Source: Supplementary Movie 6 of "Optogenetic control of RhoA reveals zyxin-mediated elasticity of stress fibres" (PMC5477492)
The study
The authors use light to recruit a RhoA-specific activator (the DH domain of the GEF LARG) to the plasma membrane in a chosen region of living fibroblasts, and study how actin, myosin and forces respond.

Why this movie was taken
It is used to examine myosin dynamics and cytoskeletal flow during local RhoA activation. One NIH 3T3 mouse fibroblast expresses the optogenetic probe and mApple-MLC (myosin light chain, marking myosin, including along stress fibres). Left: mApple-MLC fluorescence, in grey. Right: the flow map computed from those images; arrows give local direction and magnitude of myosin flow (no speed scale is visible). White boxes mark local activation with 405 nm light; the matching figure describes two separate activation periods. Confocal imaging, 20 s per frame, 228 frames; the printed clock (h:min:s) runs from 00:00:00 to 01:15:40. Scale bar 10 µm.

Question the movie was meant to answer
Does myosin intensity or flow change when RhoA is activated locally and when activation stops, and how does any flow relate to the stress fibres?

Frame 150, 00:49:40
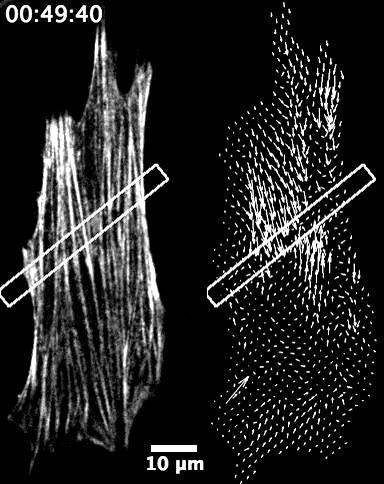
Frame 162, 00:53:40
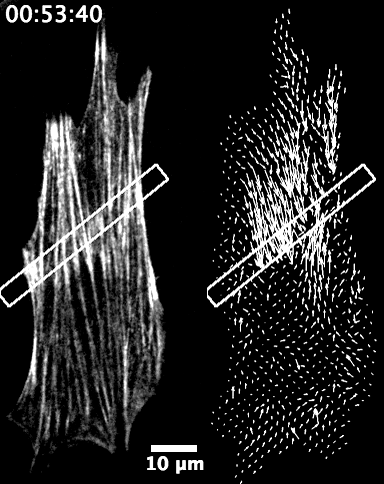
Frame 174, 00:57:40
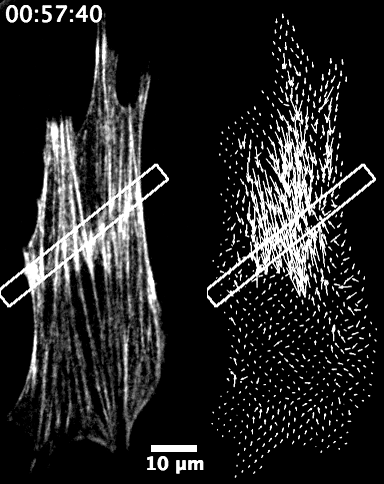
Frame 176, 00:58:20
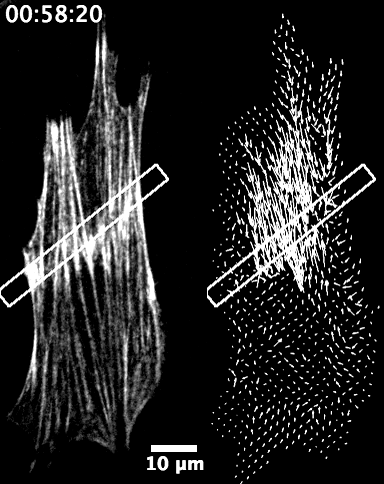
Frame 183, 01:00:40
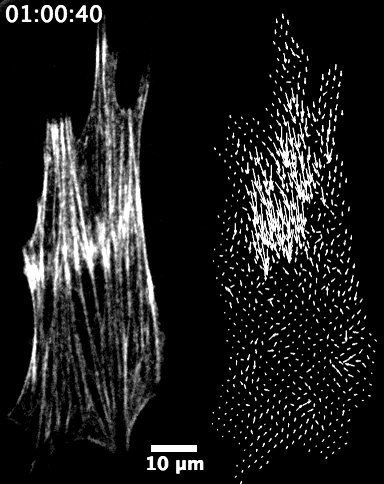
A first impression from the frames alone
In the second activation the streams meet beyond the lit strip, so the contraction centre is displaced from the RhoA input. Seen: in the first activation, flow slows inside the strip and the myosin band lies along it. In the second, shoulder-side and central flow crosses the strip. The brightest central segments lie a few micrometres past it, and far-side fibres still approach. Inference: the stall point is probably set by force and drag balance along each fibre rather than by where RhoA is activated. The upper arm had lost anchorage by then, so its side may yield and supply material faster. Spread of active RhoA or transported active myosin, and the ~3 µm shift of the second strip, are alternatives.

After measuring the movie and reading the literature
Contraction meets beyond the lit strip, locally, late
In one cell, late in the second of two light periods, a central group of fibres had opposing myosin streams meeting about 3-6 µm beyond the lit strip while the fibres beside it met at the strip's edge; why is not known.

The deciding tests cannot be run on these files: RhoA and traction were not imaged in this cell, and no strip was repeated in place. What follows is one cell, one event.

When a strip of this fibroblast is lit, RhoA is expected to recruit myosin there and fibres on both sides should be drawn in. The first reader noted that in the second lighting the streams met outside the strip. I measured velocity on the raw myosin panel with the box outline masked.

The displacement is real but narrow. Late in the second activation, 2 of 5 sectors (x=75-105, about 7 µm) reach zero velocity about 3-6 µm beyond the lower edge; the firmer one, x=90-105, still has 6-7 nm/s leaving the strip, in odd and even frame pairs alike. The other 3 sectors meet at the edge. In the first activation, none of the 5 is more than 0.6 µm beyond it. Synthetic positions are recovered within 0.7 µm.

The central meeting point migrates downward in both activations: from above the first strip into it, and from within the second strip to beyond it. Myosin in the central sector of the second strip rises until frame 163, then declines as the zone below brightens; in the first it keeps rising. I read this as recruited myosin carried out by stronger inflow from above. In the first activation the inflow was stronger from below and the meeting point lay on the upper side.

Several measurements limit that reading. The shoulder fibres are also fed much faster from above in the second activation, yet meet at the edge. The right sector brightens mainly outside the strip although its streams meet at the edge, which suggests spread of activation or inflow from below. In the probe movie prGEF extends 2-3 µm past one side of the box. The right arm retracts, but the fibres beneath it are slow and meet at the edge, so lost anchorage is not supported as the cause; untraced fibres leave it open.

In 3 of 3 other myosin movies the band stayed centred on the box; none has a second activation.

The paper plots the effect without remarking on it in the passages read: Fig. 4b,c, a kymograph from this cell, shows the second myosin track leaving the box, and Fig. 3b shows the stream crossing it. The text says flow goes toward the activation regions. What is added is measurement and the contrast between fibres: modest, and mechanically unsurprising.

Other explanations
(1) Upper-arm anchorage loss. For: right arm tip retracts, y=20 to 63 px between frames 61 and 137 and to 83 by frame 183; shoulder tip moves 106 to 118 px overall. Against: fibres under that arm (x=120-138) flow 1-4 nm/s and meet at the edge. Not testable without fibre tracing; the arm notch also moved. About 0.2.
(2) Active RhoA, probe or light reaching beyond the strip. For: in s2 prGEF extends 2-3 µm past one side of its drawn box; the right sector brightens outside the strip in step with the inside, and most zero points sit at the lower edge rather than mid-strip. Against: does not explain why only the centre's zero point is displaced, nor the fall inside. Needs a probe or RhoA image in this cell, which does not exist. About 0.2 alone, higher as a contributor.
(3) Strip 2 lies 3.7 µm lower, on material conditioned by activation 1, or the centre has a local weak point or fibre end. Distances are relative to each strip, so the shift alone does not create overshoot; weak points untested. About 0.1.
(4) Measurement artefact (outline, defocus, PIV, fixed columns mixing fibres): made unlikely by masking, synthetic recovery, odd/even agreement and the authors' own kymograph.

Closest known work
PMC5477492 (source; the only paper opened): same cell, same effect plotted in Fig. 4b,c and Fig. 3b. Left as new: the numbers, the migration in both activations, the restriction to the central fibres, and the opposite side early in activation 1.
Not opened, abstract openings only: PMC9639824 (advection-reaction FRAP in stress fibres; same idea that fibre flow shifts protein position, no optogenetics); PMC5362241 (model of advection and RhoA zones at junctions, different system); PMC9989885 (optogenetic RhoA on micropatterns); PMC5309899 (optoGEF-RhoA, traction); PMC11217342 (adhesion sliding under local contractility). Seven searches found no title or abstract on a displaced convergence point; absence is not established beyond that.

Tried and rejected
Whole-period averaging gave only +0.7 to +2.0 µm in the centre, so the displacement is late. A first zero-crossing rule missed many columns, and was replaced by a cumulative-sum split and then full velocity profiles. Automatic tip detection failed for the left arm and notch and is not used. Gap-5 correlation gave 8-12 nm/s outliers at x=75-90. A general rule that inflow imbalance sets the meeting point was rejected: the shoulder sector breaks it. Anchorage loss was not adopted as main cause.

